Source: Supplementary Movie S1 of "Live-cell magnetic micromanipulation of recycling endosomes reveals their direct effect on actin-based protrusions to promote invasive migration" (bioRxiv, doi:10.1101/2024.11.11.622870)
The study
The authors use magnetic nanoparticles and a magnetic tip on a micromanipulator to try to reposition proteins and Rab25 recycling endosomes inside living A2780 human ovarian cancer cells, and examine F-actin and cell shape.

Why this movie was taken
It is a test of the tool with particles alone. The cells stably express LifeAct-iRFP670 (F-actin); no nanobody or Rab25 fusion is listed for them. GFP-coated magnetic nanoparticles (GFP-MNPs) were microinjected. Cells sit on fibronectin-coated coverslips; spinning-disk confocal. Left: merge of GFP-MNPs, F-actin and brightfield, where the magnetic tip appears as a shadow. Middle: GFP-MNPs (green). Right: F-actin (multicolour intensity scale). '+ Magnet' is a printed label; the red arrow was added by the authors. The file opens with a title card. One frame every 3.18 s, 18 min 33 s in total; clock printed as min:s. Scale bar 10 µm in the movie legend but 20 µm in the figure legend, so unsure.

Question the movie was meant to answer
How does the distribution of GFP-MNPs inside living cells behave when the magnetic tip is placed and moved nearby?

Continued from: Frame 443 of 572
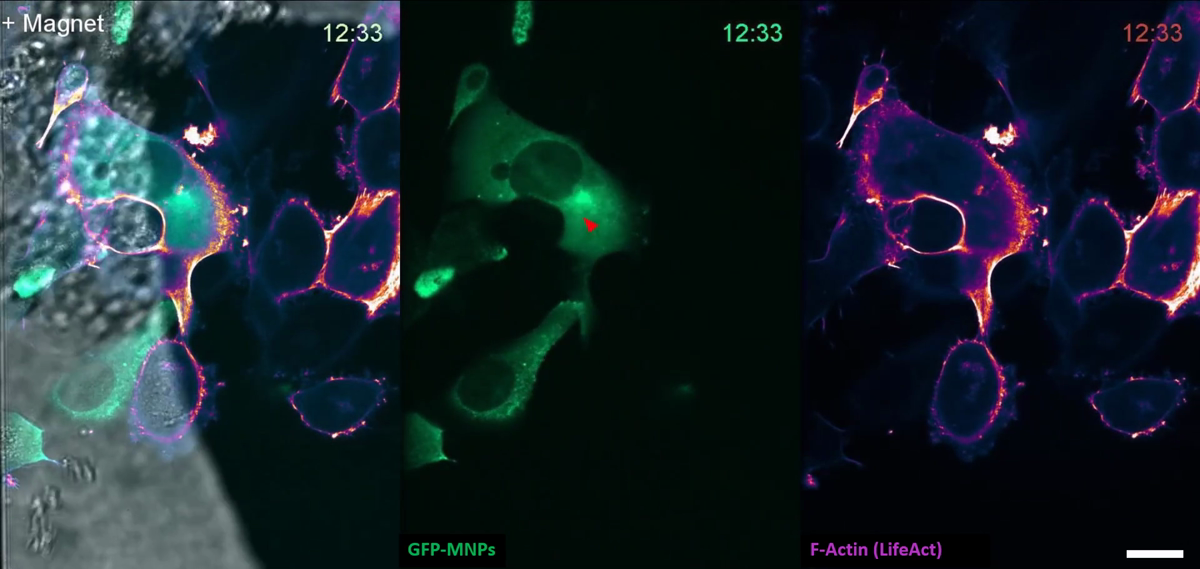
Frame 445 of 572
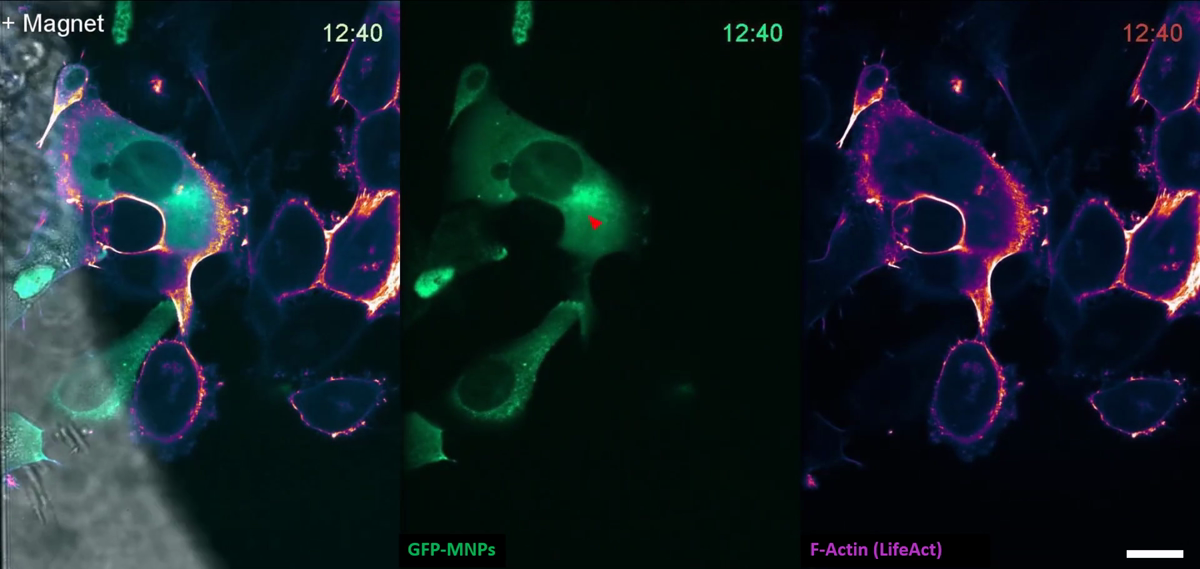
The large cell's mobile GFP-MNPs stay gathered beside the nucleus as the magnet moves again. The tip's shadow holds still until 12:36, then within one frame sweeps over nearly the whole cell and part of the middle cell. By 12:40 the compact patch has broadened into a more diffuse, speckled mass against the nuclear edge. The pull on this pool has probably changed strength or direction, letting some particles spread, but finer grains also sharpen throughout the cell, so a focal shift may account for part of this. The nucleus still excludes particles, and the middle cell's gradient is essentially unchanged.

The detached LifeAct-positive tuft vanishes in that same step, leaving only a small bright body farther from the cell, possibly a piece of it. This timing supports loose debris or a cell fragment displaced by the tip or the fluid it pushes. The large cell's cortex and the ring around the enclosed cell hold their shape, so neither the tip's sweep nor the particle shift visibly remodels the attached actin.

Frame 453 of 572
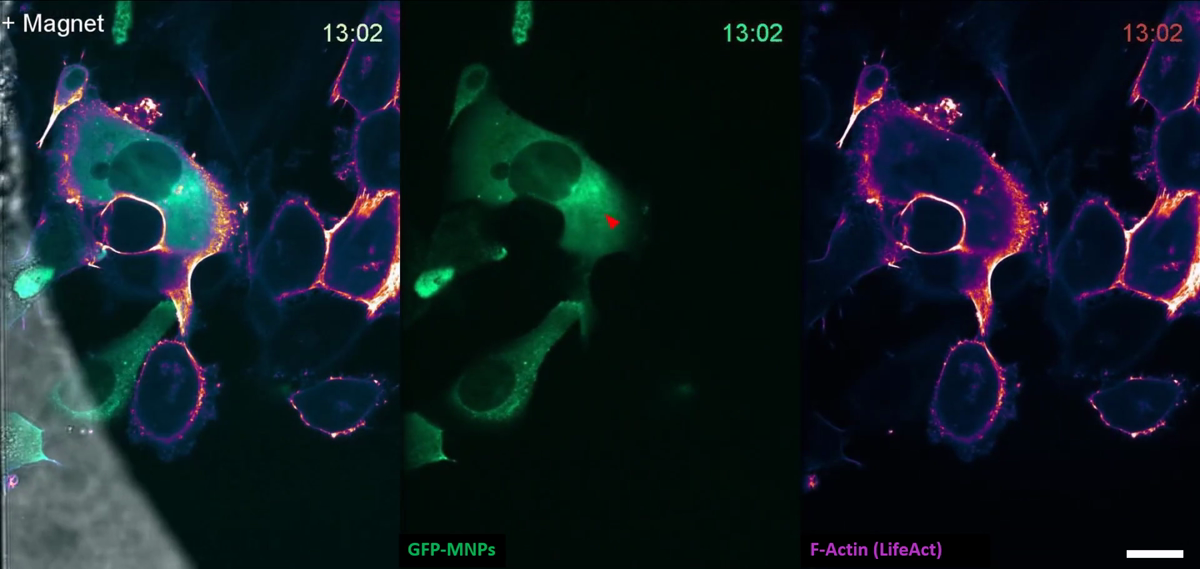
The large cell's mobile GFP-MNPs are spreading out of their perinuclear patch while the tip covers the cell. Over about 20 s the tip's dark shadow extends farther over the enclosed and middle cells, and the patch loosens into a broader band running along the nuclear edge toward the outer cortex. The cell's total signal stays nearly constant, so particles are probably moving within the imaged plane rather than leaving it. No new dense cap forms, so diffusion down the concentration gradient is the simplest explanation, although a weaker or turning pull could contribute. A few bright grains stay at the nuclear edge beside a small LifeAct spot, perhaps clusters or particles caught in vesicles.

The middle cell's distribution is essentially unchanged, and the large cell's cortex and the ring around the enclosed cell hold steady. The small detached LifeAct-positive body fades by about 12:49, then a large tuft appears on the upper edge between 12:59 and 13:02, without detectable GFP. Arrival that abrupt favours loose material carried into place or into focus over local actin assembly.

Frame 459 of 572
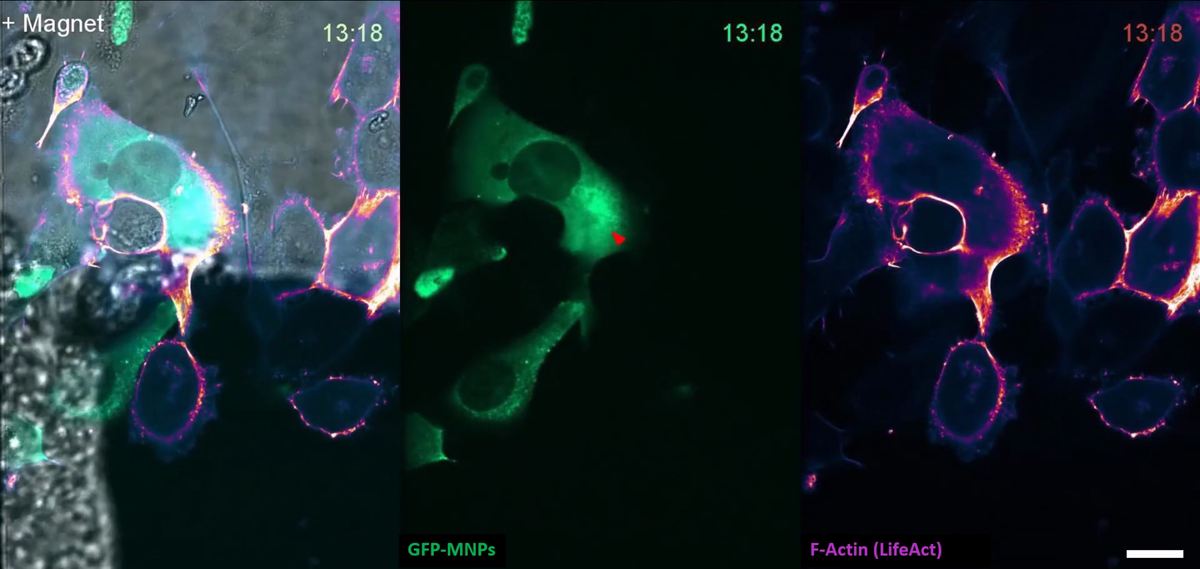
The large cell's mobile GFP-MNPs are being gathered again, shifting from the nuclear edge toward the outer cortex. At 13:02 they form a plateau between nucleus and cortex. By 13:15 the pool is brighter and grainy, and by 13:18 it peaks nearer the cortical fringe, still a few micrometres inside it, while the nuclear side dims. That shift within about 16 s fits renewed drift of free particles more than diffusion, which should have kept evening them out. The cell's total signal also rises by about 12% with the far cytoplasm unchanged, so some particles are probably coming back into the imaged plane as the direction of pull becomes less upward.

The tip's shadow supports a turning pull: its upper edge moves down off most of the large cell, so that by 13:18 the tip lies over the middle and oval cells.

The middle cell's particles change only slightly. The LifeAct tuft is gone from the upper edge by 13:15, again suggesting loose debris, while the attached cortex and enclosed-cell ring hold, so the particles move without evident actin remodelling.

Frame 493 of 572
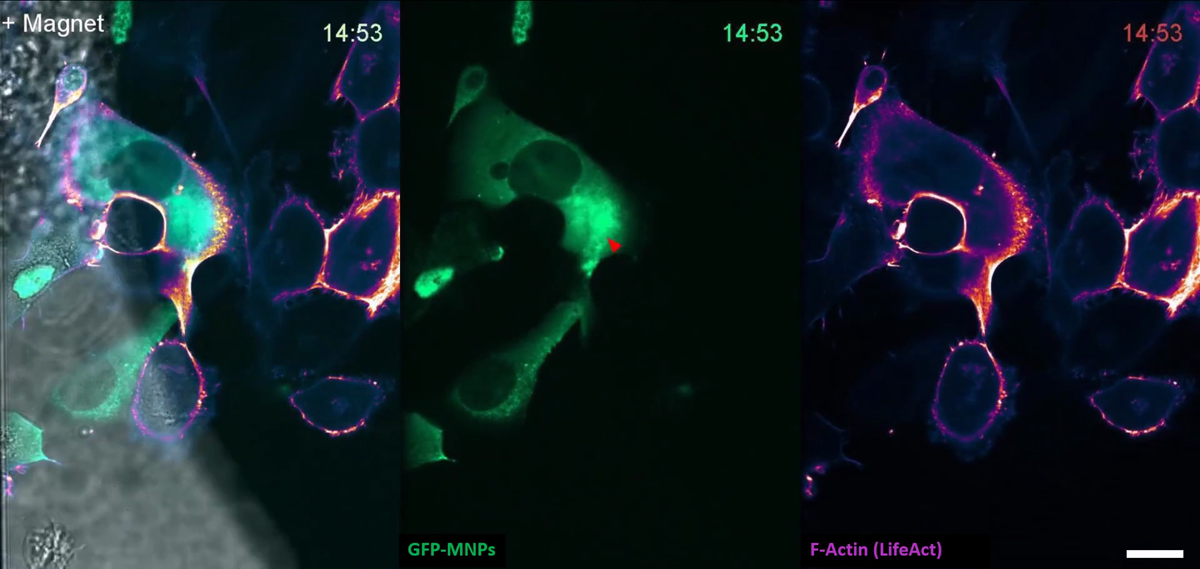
The large cell's mobile GFP-MNPs are pulled to its lower edge, held there, then released or re-aimed. By 13:37 they pile up sharply along the concave cortex where the cell narrows into its actin-rich stalk, and they stay until about 14:18. At the same time, particles in the middle cell line up along its edge facing the oval cell, where signal rises by about 40%, its clearest response since the tip returned. The two cells' different directions of pull converge near the stalk and oval cell, probably locating the strongest gradient there.

After the tip's shadow jumps over the large cell by 14:18, the wedge tightens, then streams back inward, forming a broad lobe between nucleus and cortex by 14:53. The middle cell's line fades over the same half minute, so both pools follow the tip at a similar pace. A turning pull plus diffusion would explain this; bright spots left in the neck suggest slow escape from a confined space.

LifeAct along the cortex and stalk barely changes. A bright patch at the large cell's edge near the enclosed cell appears in one step at 14:18 and fades after about 14:31, probably loose material.

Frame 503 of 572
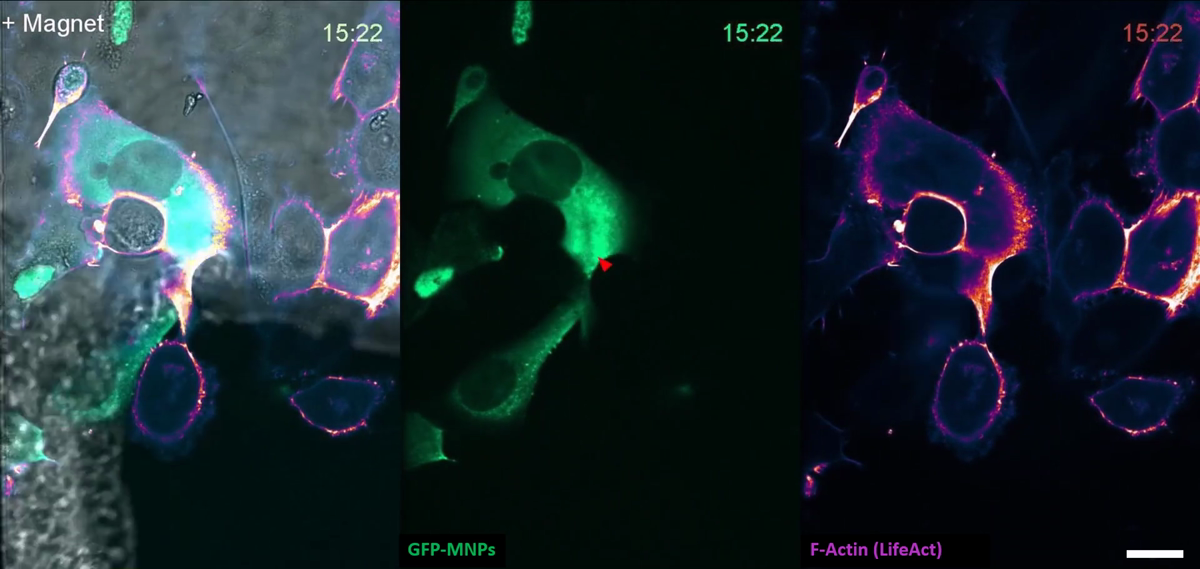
The large cell's mobile GFP-MNPs are being re-aimed toward the concave lower edge, again following the tip. Until 15:12, with the tip's shadow first beside the cell and then covering it, the particles form a compact lobe between nucleus and outer actin-rich fringe. The shadow then jumps to below the stalk, and within about 10 s the lobe elongates toward the stalk's mouth, where the pool now ends sharply at the cell boundary. The speed and matched direction favour magnetic drift of a free cytosolic pool.

The middle cell answers in the same few seconds: signal along its edge facing the oval cell rises by about a quarter as the tip arrives over it. Its particles are therefore neither trapped nor clearly slower than the large cell's, although fewer of them are in play.

The large cell's pool is still broad, so drift has probably only begun to compact it. The fringe, stalk and enclosed-cell ring keep their LifeAct pattern, so redirecting this cargo still needs no visible actin remodelling.

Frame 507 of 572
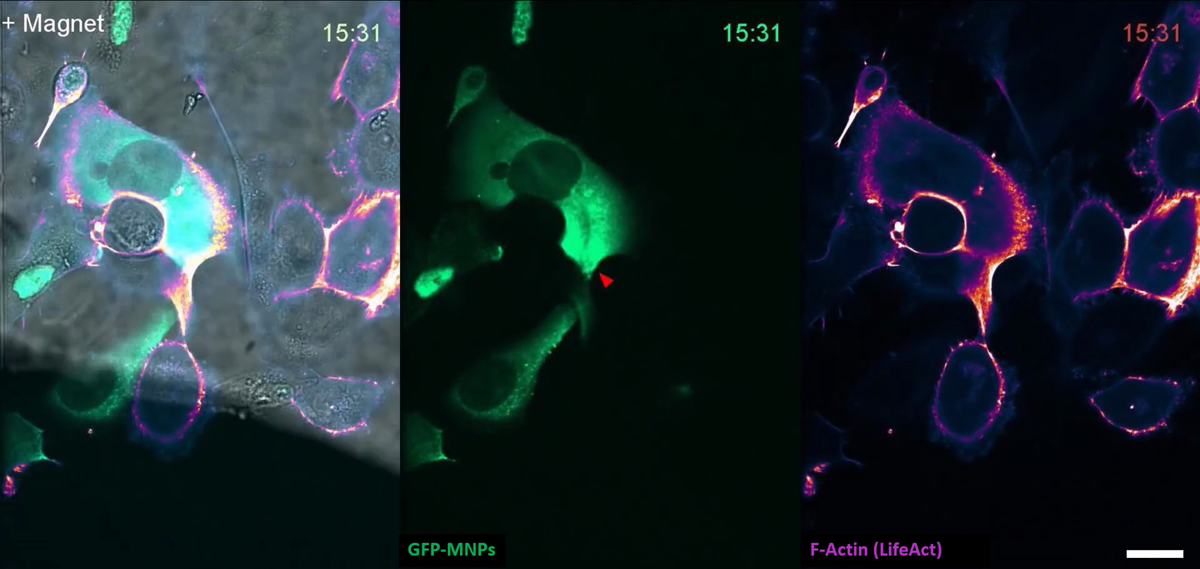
The large cell's mobile GFP-MNPs are gathering farther toward the mouth of its actin-rich stalk and along the enclosed cell's border, continuing the re-aiming that had just begun. As the tip's shadow moves away below the stalk, uncovering the stalk and part of the middle and oval cells by 15:31, signal rises by about a fifth at the mouth and a third along that border, while the outer fringe thins. The advance toward the retreating tip favours magnetic drift over simple relaxation, and the border probably acts as a wall along which particles collect.

The pool becomes streaky, with a darker line through it, perhaps because organelles or filament bundles divide the flow. Only faint GFP lies beyond the mouth, where LifeAct is dense; bundled actin may hinder entry, but the stalk's small volume could also explain the weak signal.

The middle cell keeps its particles and puncta along the side facing the oval cell, as expected while the tip stays on that side. The LifeAct fringe, stalk and enclosed-cell ring hold their shape, so the particles still move without visible actin remodelling.

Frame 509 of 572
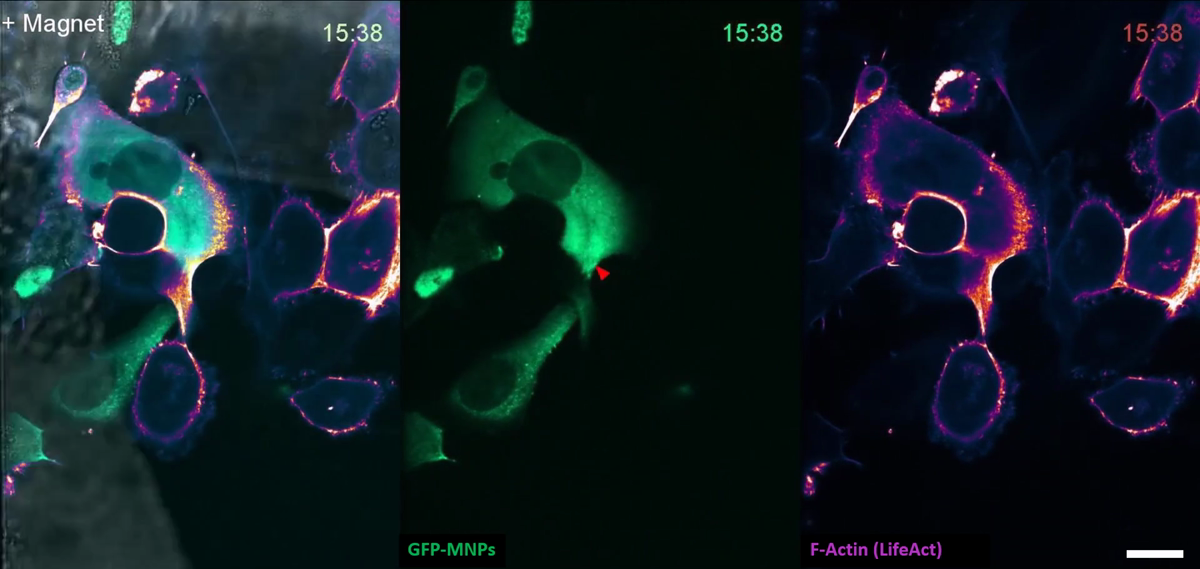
The large cell's mobile GFP-MNPs are loosening but have not left the stalk's mouth, because the magnet has only just moved. The particles stay concentrated near the mouth through 15:34. By 15:38 the tip's shadow has jumped back over the stalk, the oval cell and much of the large cell, and the pool is dimmer both at the mouth and along the enclosed cell's border. The outer fringe gains nothing, and the cell's total signal drops by about 8%, so part of the pool is probably being lifted out of the imaged plane as the tip comes overhead. A turned or weakened pull or a small focal change could contribute, though the neighbour's compact patch and LifeAct hold steady. The middle cell's particles barely change.

A LifeAct-positive tuft without detectable GFP appears outside the large cell's upper edge in that same step. Its repeated abrupt appearances and losses around tip moves suggest a cell fragment stuck to the tip, rather than actin assembled by the large cell. The attached fringe, stalk and enclosed-cell ring hold their pattern.

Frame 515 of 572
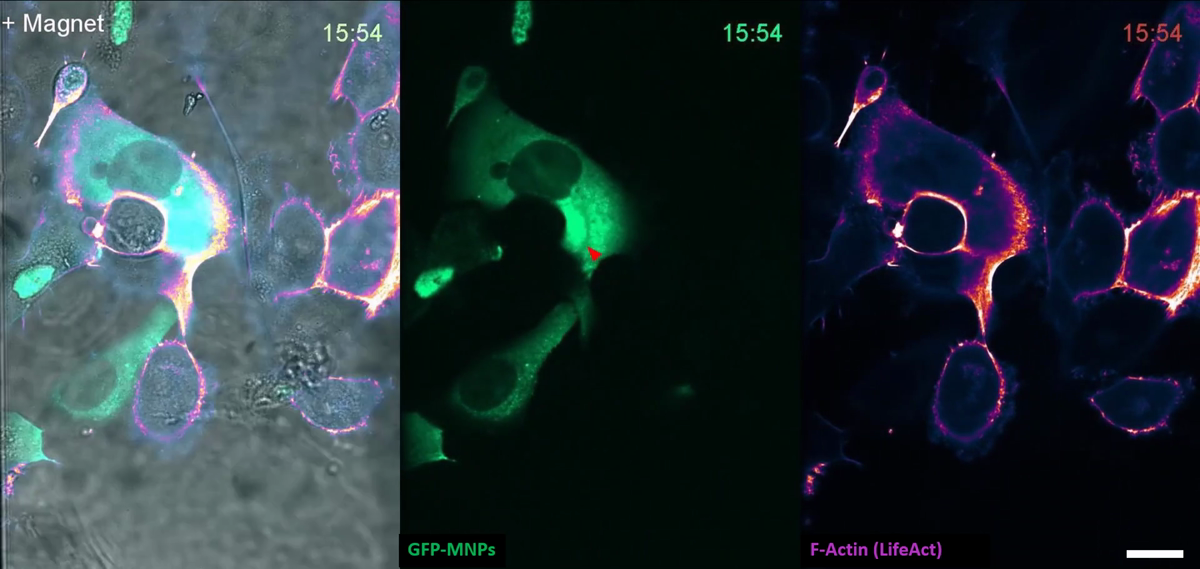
The large cell's mobile GFP-MNPs are drawn back from the stalk's mouth and gathered beside the enclosed cell, so the pool is re-aimed rather than simply relaxing. By 15:44, with the tip overhead, the mouth has lost about 30% of its signal and the cell's total has fallen further. By 15:47 the shadow covers the enclosed and middle cells, and particles are already building along the enclosed cell's border. By 15:54 the shadow is gone and that border is brighter still, while the mouth stays sparse. Diffusion alone should not concentrate them. Total signal recovers by about 12% as the tip leaves, so particles probably also sink back into the imaged plane, while the steady neighbour's patch argues against a general optical gain. The middle cell's edge line fades by about 15%, as if released too. Some GFP grains remain near the mouth, consistent with slow escape from the narrowing.

The LifeAct-positive tuft disappears by 15:44, again fitting tip-borne material. With brightfield restored, the enclosed cell shows granular contents, supporting a real cell rather than an empty space. LifeAct along the fringe, stalk and ring remains steady.

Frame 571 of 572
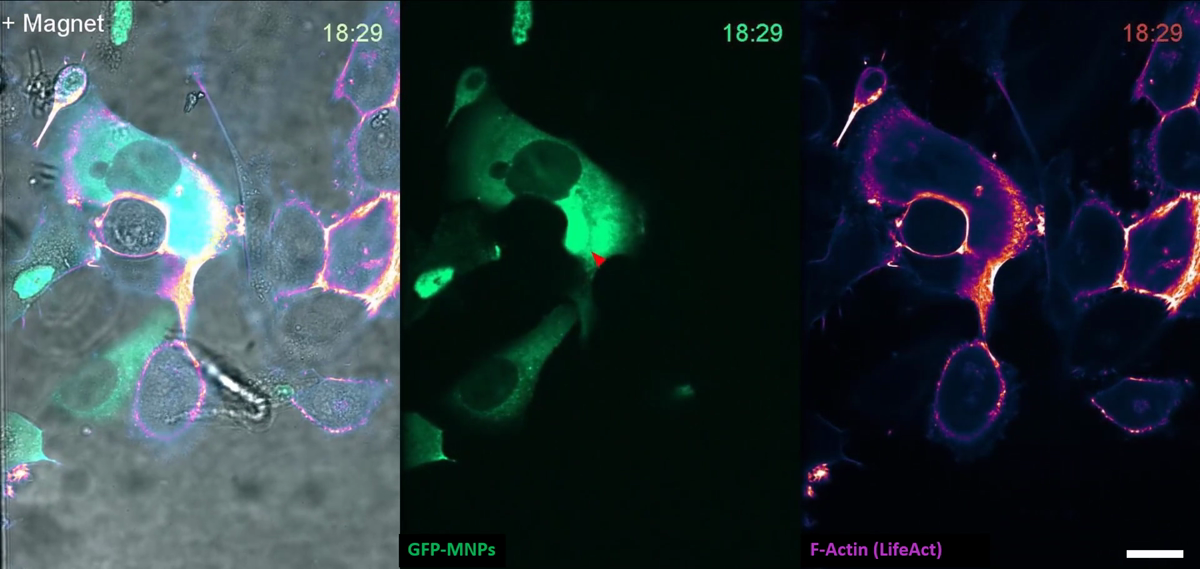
The large cell's mobile GFP-MNPs stay gathered between the nucleus, the enclosed cell and the stalk's mouth for two and a half minutes with no tip shadow in view, but they even out within that region. Signal along the enclosed cell's border peaks near 16:13 and then slips, while the mouth and outer fringe each gain about a third. The cell's total rises by about 14%, so particles may still be settling back into the imaged plane, although the neighbour's patch brightens by about a tenth and some of the gain may be optical. The far cytoplasm gains only slightly. Slow escape from a crowded pool, residual pull or both could hold it there; injected particles elsewhere needed minutes to disperse [PMC8471295]. The middle cell dims slowly and keeps much of its one-sided distribution.

From about 16:48, LifeAct-positive projections build up outside the large cell's outer cortex, with faint GFP beads there by the end. Their gradual growth suggests small protrusions or blebs forming, unlike the abrupt tuft. They lie away from the densest particles, so pulling is not clearly their cause.

An unlabelled rod pivots beside the oval cell, probably debris turned by flow or field. The main cortex, stalk and enclosed-cell ring hold.

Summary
The GFP-MNPs behave largely as a mobile cytosolic pool: magnetic force makes them drift, diffusion and mixing spread them, and the cortex and nucleus confine them. They begin spread through the cytoplasm at 00:00. By 00:28 they line the lower-left cell's edge and a pocket beside the large cell's nucleus; a separate cap builds at the large cell's corner from 01:06 and is dense by 03:04. With the tip out of view, the lower-left cell nearly evens out in two minutes, but the large cell keeps a broad lobe and the middle cell stays lopsided (06:53–10:07).

With the tip back, the cap is dense at 10:16, after an abrupt change of view. The pool then moves to the enclosed cell's border (11:14), beside the nucleus (12:33), toward the outer cortex (13:18), the concave lower edge (13:37–14:18), back inward (14:53), toward the stalk's mouth (15:31), and beside the enclosed cell (15:54), where it largely stays until 18:29. LifeAct shows no consistent actin response to these moves.

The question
GFP-MNPs inside living cells gather on one side under the magnet, and the pool can be moved repeatedly when the tip moves, usually within ten seconds to a minute. The movie answers this clearly for the large cell: frames 169 and 239 show the first accumulation, 443 the perinuclear patch, 459–493 the cortical and lower-edge moves, and 503–515 the later re-aiming. The lower-left and middle cells also re-aim, the former within seconds in frames 239–249.

Reversibility is only partly answered. The lower-left cell relaxes by frame 321, but the large and middle cells remain uneven through 391. The view changes in one step between 10:10 and 10:16, probably a pause or refocusing, so the concave edge and weaker oval-cell fringe that appear there cannot be read as responses, nor can the cap's return be timed. The shadow is a poor guide to force direction, and no magnet-free control is shown, so force and residual pull cannot be measured.

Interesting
First, while the tip's shadow lies over the large cell, from 10:36 to about 12:10, its total in-plane signal falls by about 30%, and part returns later. LifeAct and a neighbour's patch stay steady, so particles probably move upward out of the section. I am confident of the loss, less of the direction. Z-stacks would show it.

Second, relaxation differs between cells: about two minutes in the lower-left cell, over six in the other two. Injected 40 nm particles elsewhere took 2 to 35 min [PMC8471295]. Residual pull, crowding or cell thickness could explain the difference. Withdrawing the magnet fully, then using FRAP and a co-injected inert volume dye, would separate these.

Third, a neighbour's compact bright patch barely moves throughout. It may be an injected nucleus retaining particles, or an aggregate. Its immobility is clear; its identity is a guess. A DNA dye and deliberate nuclear injection would test whether nuclei hold particles.

